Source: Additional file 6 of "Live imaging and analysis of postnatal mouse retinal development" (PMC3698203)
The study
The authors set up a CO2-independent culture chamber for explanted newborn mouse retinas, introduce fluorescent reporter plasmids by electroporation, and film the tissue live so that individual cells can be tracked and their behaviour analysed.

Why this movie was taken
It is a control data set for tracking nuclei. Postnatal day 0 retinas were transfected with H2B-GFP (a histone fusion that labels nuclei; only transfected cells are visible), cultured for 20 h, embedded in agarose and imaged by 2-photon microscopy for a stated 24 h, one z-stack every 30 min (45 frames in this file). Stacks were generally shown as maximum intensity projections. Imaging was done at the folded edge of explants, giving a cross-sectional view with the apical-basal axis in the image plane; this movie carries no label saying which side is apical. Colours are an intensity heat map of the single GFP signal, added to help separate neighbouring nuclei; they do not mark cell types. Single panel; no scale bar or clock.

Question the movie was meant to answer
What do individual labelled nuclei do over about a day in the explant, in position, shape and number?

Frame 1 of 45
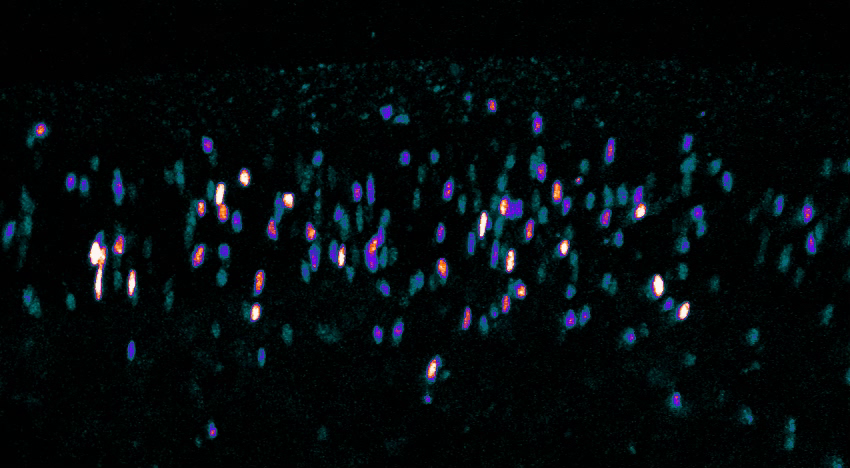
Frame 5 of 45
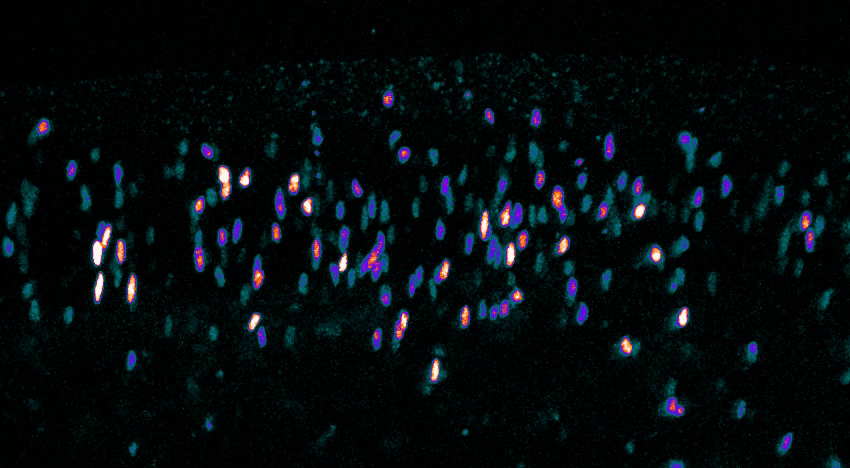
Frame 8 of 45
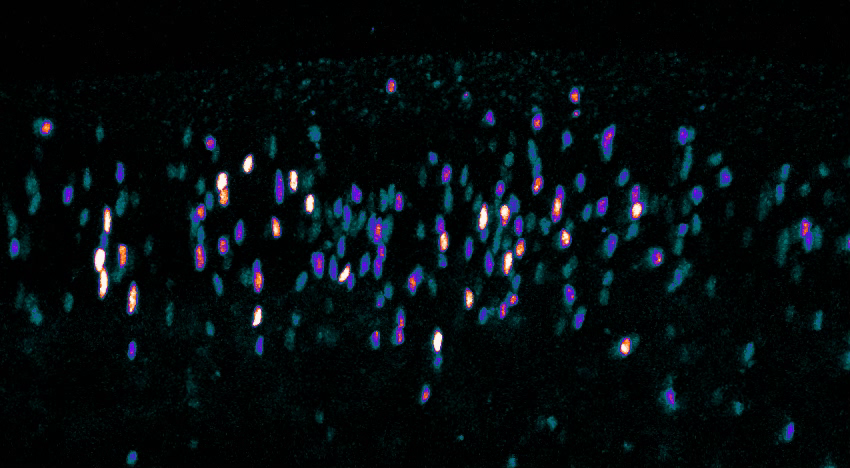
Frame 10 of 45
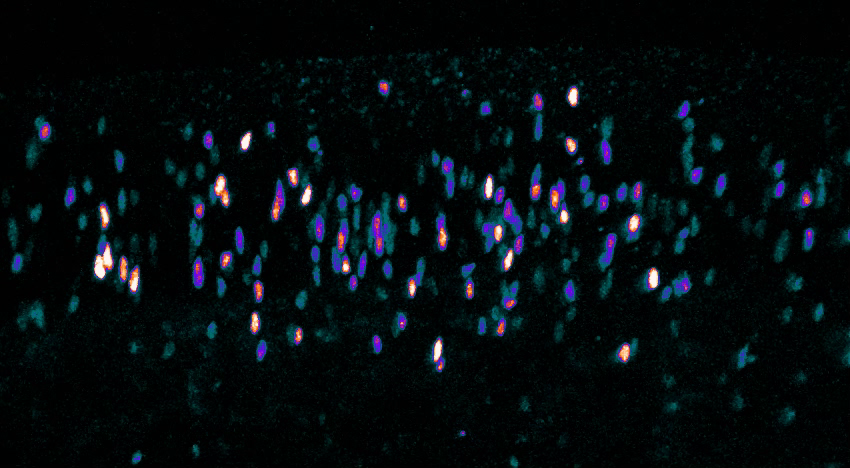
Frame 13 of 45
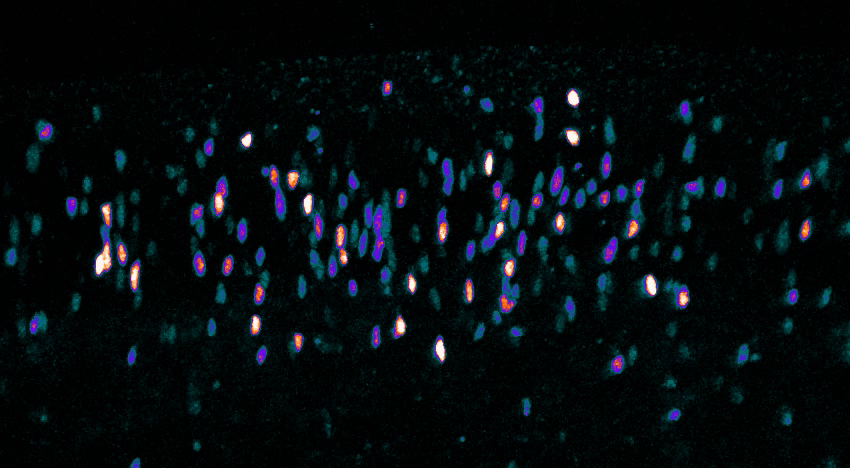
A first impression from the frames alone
Two compact near-apical nuclei hold position for about 14 h without dividing, then sink at about the same time. Both nuclei look small and compact rather than spindle-shaped. They stay near the apical side through about frame 29 with no visible plate or daughters, then move inward within a few frames of each other (about 29-32 and 31-36), although they lie well apart along the tissue. Long apical residence without mitosis argues against G2 progenitors. From other work, young photoreceptors occupy the outer layer, so they may be rod or cone precursors (inference). Near-synchronous descent of distant cells could mean a shared tissue cue, crowding from incoming mitotic nuclei, or coincidence.

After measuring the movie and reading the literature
Two outer nuclei sink, probably independently
In a newborn mouse retina filmed for about a day, two labelled nuclei stayed in the outer layer for about 14 hours without a visible division and then stepped inward about 1.5 hours apart, but at least six other outer nuclei made similar steps at other times, so the near-coincidence needs no shared signal.

What cannot be tested comes first: this movie carries only a nuclear label, so cell type, cell-cycle state and the force behind any movement stay unknown. I did not map every division, so crowding by incoming mitoses was not tested properly.

The two nuclei are real. Each can be followed as one nucleus through all 45 frames, and retracking in the raw version of the recording gives the same paths. Neither shows a plate or daughters, whereas a division of another outer nucleus is obvious at frame 38. The field barely drifts and the median nucleus does not move when these two do.

The description needs tightening. The nucleus left of centre rises 28 pixels, sags, then drops about 35 pixels, half-way at frame 34. The far-left nucleus creeps inward, elongates from about frame 24, and drops about 45 pixels, half-way at frame 31. One stays compact; the other does not. The drops are 1.5 hours apart.

The case for a shared cue is weak. Of ten automatically found inward moves by outer nuclei, eight are confirmed in raw images as one nucleus without a visible division; one was a division and one was doubtful. The eight, which include these two, are centred at frames 9, 13, 24, 27, 29, 31, 34 and 41. No window holds more than chance predicts, and with eight moves some pair almost always falls within three frames. Against this, five of eight fall in frames 24-34 where 2.6 are expected: p=0.076 for a window fixed in advance, 0.42 after scanning. The test would catch five synchronous nuclei of eight, but four only half the time, and cannot exclude a cue shared by just two. One of the eight moves in nearly the same column as the first nucleus, at frame 31; local coupling there is possible.

In the one usable independent movie, I saw by eye an outer nucleus that stays about 24 of 28 time points and a separate mid-layer nucleus that pauses and steps inward. The source paper describes motile and immotile nuclei, and its plotted traces from this recording include plateau-then-step curves at various times, without comment that I found. Identified mouse rods pause and move basally in similar explants, with unsynchronised fast apical jumps; G1 progenitors drift basally.

Conclusion: two genuine, ordinary repositionings whose near-coincidence is best read as chance. What remains unexplained is the brisk inward step of the far-left nucleus, one of eight such moves.

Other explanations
1. Shared tissue cue: about 8%. For: 1.5 h apart; 5 of 8 moves in frames 24-34. Against: no significant cluster; the median outer nucleus does not move. A cue limited to few nuclei is not excluded.
2. Crowding by incoming mitoses: as a common cause about 5%. The one bright division I timed (frame 38) follows both descents and is more than 120 px from A and 450 px from B. I did not map all mitoses, so the first reader's test (descents against time-shuffled mitoses) was not run. Passive displacement of each nucleus by neighbours is quite possible and untested.
3. Drift, stage move, identity swap: <2%.
4. Progenitors: G2 is unlikely with no division in about 22 h; long G1 or S, or slowed cycling in the explant, is not excluded.
5. Photoreceptor precursor: plausible for A (about 40%), less for B (about 25%); guesses, no marker.
6. A and its frame-1 neighbour as sisters: about 25%. They sit together in frame 1 and part over frames 3-6, but GFP differs 10.7k v 6.1k and their division was not filmed.

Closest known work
Nearest: PMC8356022 (opened, passages). Mouse P1-P7 explants with rod reporter: 493 basal and 307 apical movements in 394 rods at P1, with pauses between; rapid apical moves not synchronised; no comparably fast basal subgroup. Same: outer nuclei pause and move basally. Differs: cells identified as rods; ours are unidentified. Left as new: only the long stay then step of two particular unidentified nuclei, which is descriptive. I have no valid micrometre scale, so I cannot say that our inward steps are faster than theirs.
PMC6139133 (opened, passages): mouse slices with Fucci; G1 nuclei move erratically with overall basal displacement. Same: basal displacement without division; differs: cell-cycle reporter.
PMC3698203 (source, opened): see above.
PMC7538155 (zebrafish, crowding and basal motion) and PMC2791877 (zebrafish, stochastic migration): search openings only, not opened.

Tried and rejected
Drift or common shift: rejected. Identity replacement: rejected. Clustering of outer moves: not significant; first run on all 10 automatic events (p=0.79-1.0), with an injected 5-in-4-frames control reaching only p=0.052, then on the 8 confirmed ones with a power check. Two automatic events discarded after inspection (division; crowded). The earlier list of 9 outer residents is automatic and not fully confirmed (one, track 195, merges bright neighbours). Sister pair: unresolved. Matching to Fig S3: failed by eye. Fixed-threshold tracker lost B at frame 31; a wider link gate fixed it. Mitosis-triggered descent test: not run.

